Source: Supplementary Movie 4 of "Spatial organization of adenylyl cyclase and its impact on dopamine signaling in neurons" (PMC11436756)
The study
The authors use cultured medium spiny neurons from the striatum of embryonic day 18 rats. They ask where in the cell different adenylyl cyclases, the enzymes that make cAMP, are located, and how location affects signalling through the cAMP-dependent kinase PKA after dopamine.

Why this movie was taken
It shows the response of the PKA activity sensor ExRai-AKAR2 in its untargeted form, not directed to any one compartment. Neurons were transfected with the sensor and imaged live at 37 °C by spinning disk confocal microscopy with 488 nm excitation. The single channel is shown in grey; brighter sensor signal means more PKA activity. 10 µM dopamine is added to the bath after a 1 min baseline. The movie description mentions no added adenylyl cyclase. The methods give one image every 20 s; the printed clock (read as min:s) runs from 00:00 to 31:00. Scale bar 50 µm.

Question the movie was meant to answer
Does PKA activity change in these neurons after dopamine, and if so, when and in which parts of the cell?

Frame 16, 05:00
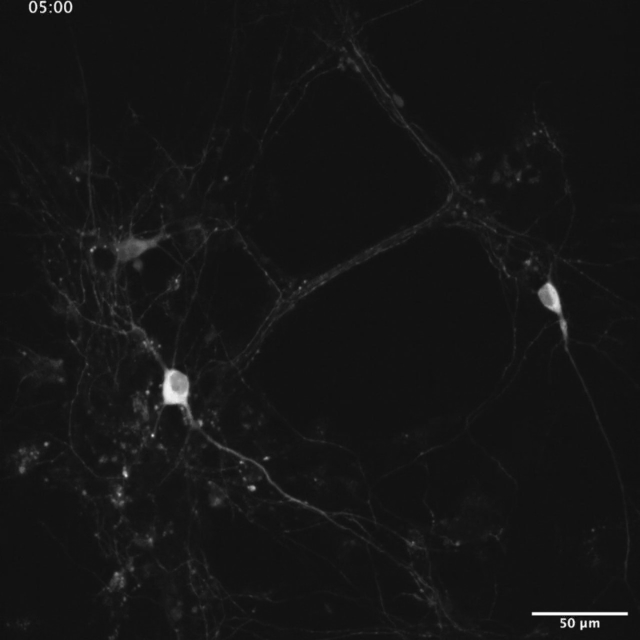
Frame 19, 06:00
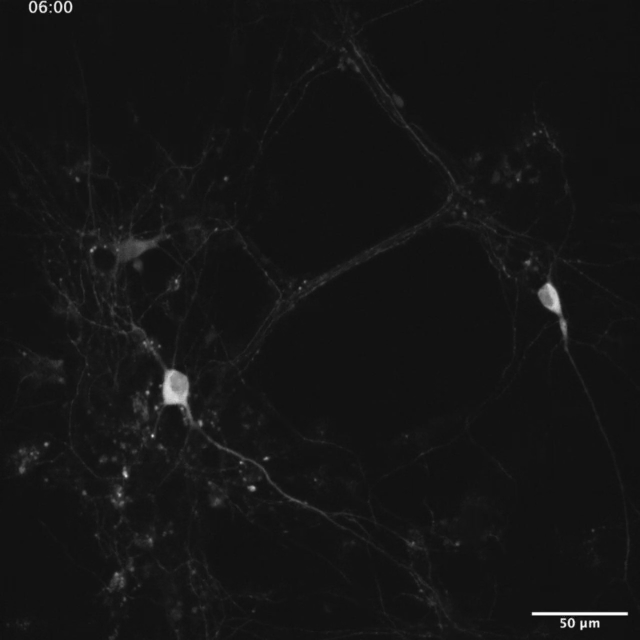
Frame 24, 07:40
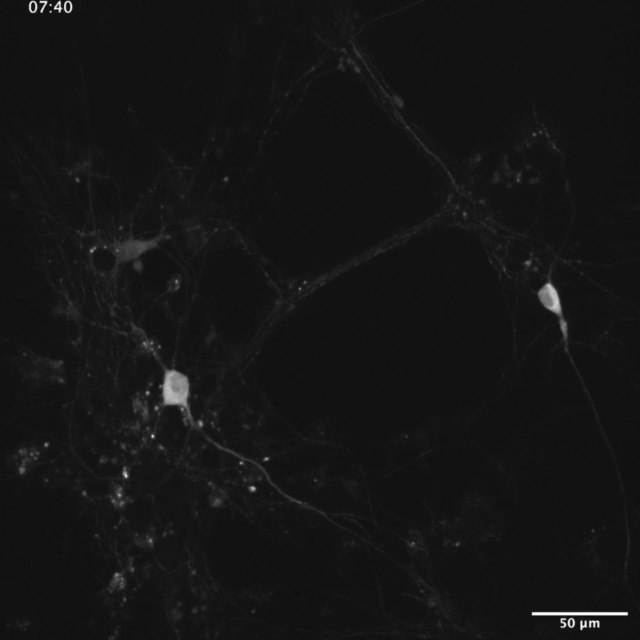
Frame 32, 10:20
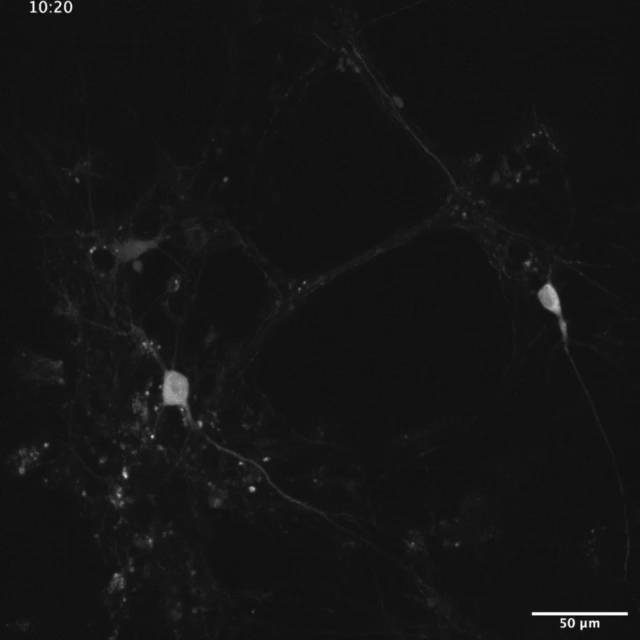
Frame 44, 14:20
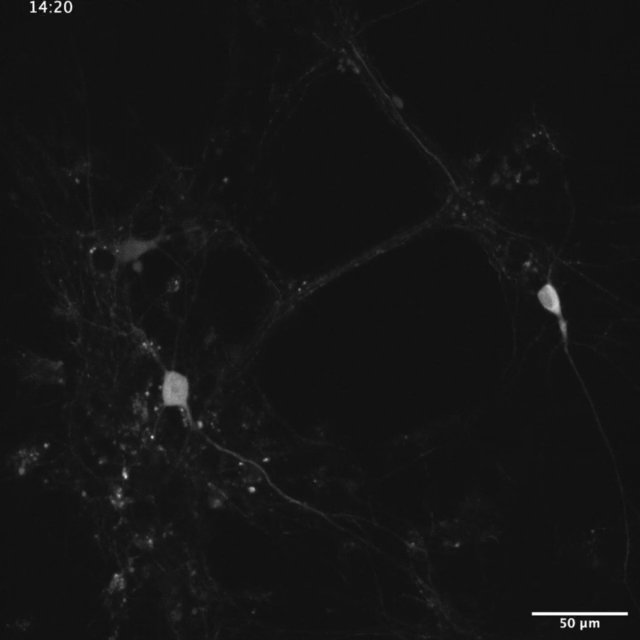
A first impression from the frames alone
Nuclear PKA signal climbs for about 20 min while the surrounding cytoplasm is flat or falling. Seen in frames: nuclear signal goes from about 1.6 times baseline at 05:00 to about 2 times by 22-26 min, while cytoplasm goes from over 3 to about 2.8 times, so the dark nuclear island slowly loses contrast. Opposite trends cannot come from out-of-focus cytoplasmic light alone unless focus or cell shape changes. Known: freed catalytic subunits enter nuclei slowly. Inference: slow kinase entry, weak nuclear phosphatase activity, or phosphorylated sensor leaking across the envelope; the untargeted sensor cannot separate these.

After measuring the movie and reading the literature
Nucleus responds slowly while cytoplasm levels off
After dopamine, the kinase-activity signal in the nucleus of one neuron keeps creeping up for about 20 minutes while the signal around it is flat or slightly falling; a second neuron does not show this, and the paper itself reports a delayed nuclear response.

Dopamine raises PKA activity in the cytoplasm of the spindle-shaped neuron by clock 02:00, leaving its nucleus as a dark island. Does the island fill in? In this neuron it does, but it is 1 of 2 somata with a resolvable nucleus. The tests that would settle the cause (z-stacks, photobleaching recovery, a non-phosphorylatable sensor) cannot be run on this movie.

Nuclear signal goes from 1.66 times baseline at 05:00 to 2.01 at 22-26 min and 2.06 at the end, while cytoplasm goes from 3.32 to 2.81-2.84. The rise is present in every quadrant, in the core and after shifting the ROI. The cytoplasm is not simply declining: it dips at about 12 min and partly recovers. Debris that does not respond fades to about 82%; if this is bleaching, the nuclear climb is underestimated and the full-span cytoplasmic fall becomes flat.

Fixed scattered light from the cytoplasm cannot make the climb (rms 12.1), though it plausibly makes much of the quick first step. A slow focus change is a stronger rival, so I fitted a drifting light fraction. It does better (rms 2.30) but not as well as a fixed fraction plus a slow response with a time constant near 14 min (1.15). The dark island also keeps its area and pattern. Simple sensor exchange gives 2.68.

Three results go against my reading. The second neuron's nucleus peaks early and falls (1.36 to 1.18, then 1.23), with only a small slow rise after bleed subtraction. In that cell simple exchange fits as well as the slow filter, and after debris correction the filter fails and drifting-fraction models win. Short-window bleed estimates are too scattered to prove a constant fraction. A third dim soma responds transiently, and its nucleus could not be segmented.

The source paper already says activity appears in the cytoplasm and then the nucleus. Its nuclear-targeted sensor rises gradually to 5-10 min and plateaus while a nucleus-excluded sensor peaks near 2 min and falls (Fig 6g,j). With the untargeted sensor, a nuclear ROI shows a quick step, then a rise to 10-12 min (Supp Fig 9b). The step is missing with the targeted sensor, consistent with cytoplasmic light (inference). Nuclear PKA responses in striatal neurons are described in PMC4346624 and PMC4596023.

What is left is one neuron climbing for about 20 min rather than 5-12 min, perhaps because its cytoplasm stays active (inference) and perhaps ordinary variation. The observation is confirmed in that cell; the mechanism is undecided; the phenomenon is in the source paper.

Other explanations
1. Fixed out-of-focus cytoplasmic light alone: rejected for the climb (R2 0.40, rms 12.1, opposite slopes). It plausibly makes most of the fast first nuclear step at 02:00-02:40.
2. Slow focus or shape change that raises the cytoplasmic fraction: about 15%. Tested as a drifting fraction: clearly better than fixed bleed, but worse than the slow filter in this neuron (rms 2.30 vs 1.15). Against: stable soma area, edges and dark island. For: no z data, ~1.5 um in-plane drift, debris fading, and a drift model wins in the second soma after debris correction.
3. Phosphorylated sensor exchanging across the envelope: about 20% as main contributor. One-rate exchange is worse here (2.68 vs 1.15) but equal in the second soma on raw data. Exchange plus nuclear dephosphorylation has the same form as the slow filter and cannot be separated. The NLS-sensor curve in the paper shows leakage is not needed in general.
4. Bleaching or display scaling: bleaching works against a rise; it could produce the late cytoplasmic decline.

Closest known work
Nearest: PMC11436756 (opened, source). Same cells, sensor, dopamine; same delayed nuclear rise against falling cytoplasm. Differs: averages, AC9 overexpression, peak at 5-12 min. Left as new: only a longer climb in 1 neuron.
PMC4346624 (opened, passages): nuclear AKAR3 in striatal neurons after uncaging cAMP/dopamine, slower for distal release; measured catalytic-subunit diffusion. Differs: local pulses; no same-cell nucleus/cytoplasm trace in the passages read.
PMC4596023 (opened, passages): AKAR2-NLS and AKAR3 in D1/D2 neurons after PDE10A inhibition; different stimulus.
PMC3831346 (opened) and PMC11542917 (opened): nothing on nuclear kinetics found. PMC6672563 (Gervasi 2007) and PMC275733 (Harootunian 1993): tried, not in the open collection. A paper on switch-like nuclear PKA responses in striatal neurons is recalled from memory only and was not found.

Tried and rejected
Fixed bleed alone; slow filter without bleed; drifting bleed fraction, linear, saturating and with baseline drift (better than fixed bleed, worse than the filter in the spindle neuron, mixed in the second soma); one-rate sensor exchange (worse in the spindle neuron, equal in the second on raw data); windowed bleed fractions (too noisy to prove constancy); third soma (wrong place; found in a check, nucleus not segmentable); ROI shifts and debris-based correction (observation survives); Movie 3 as control (unsuitable).

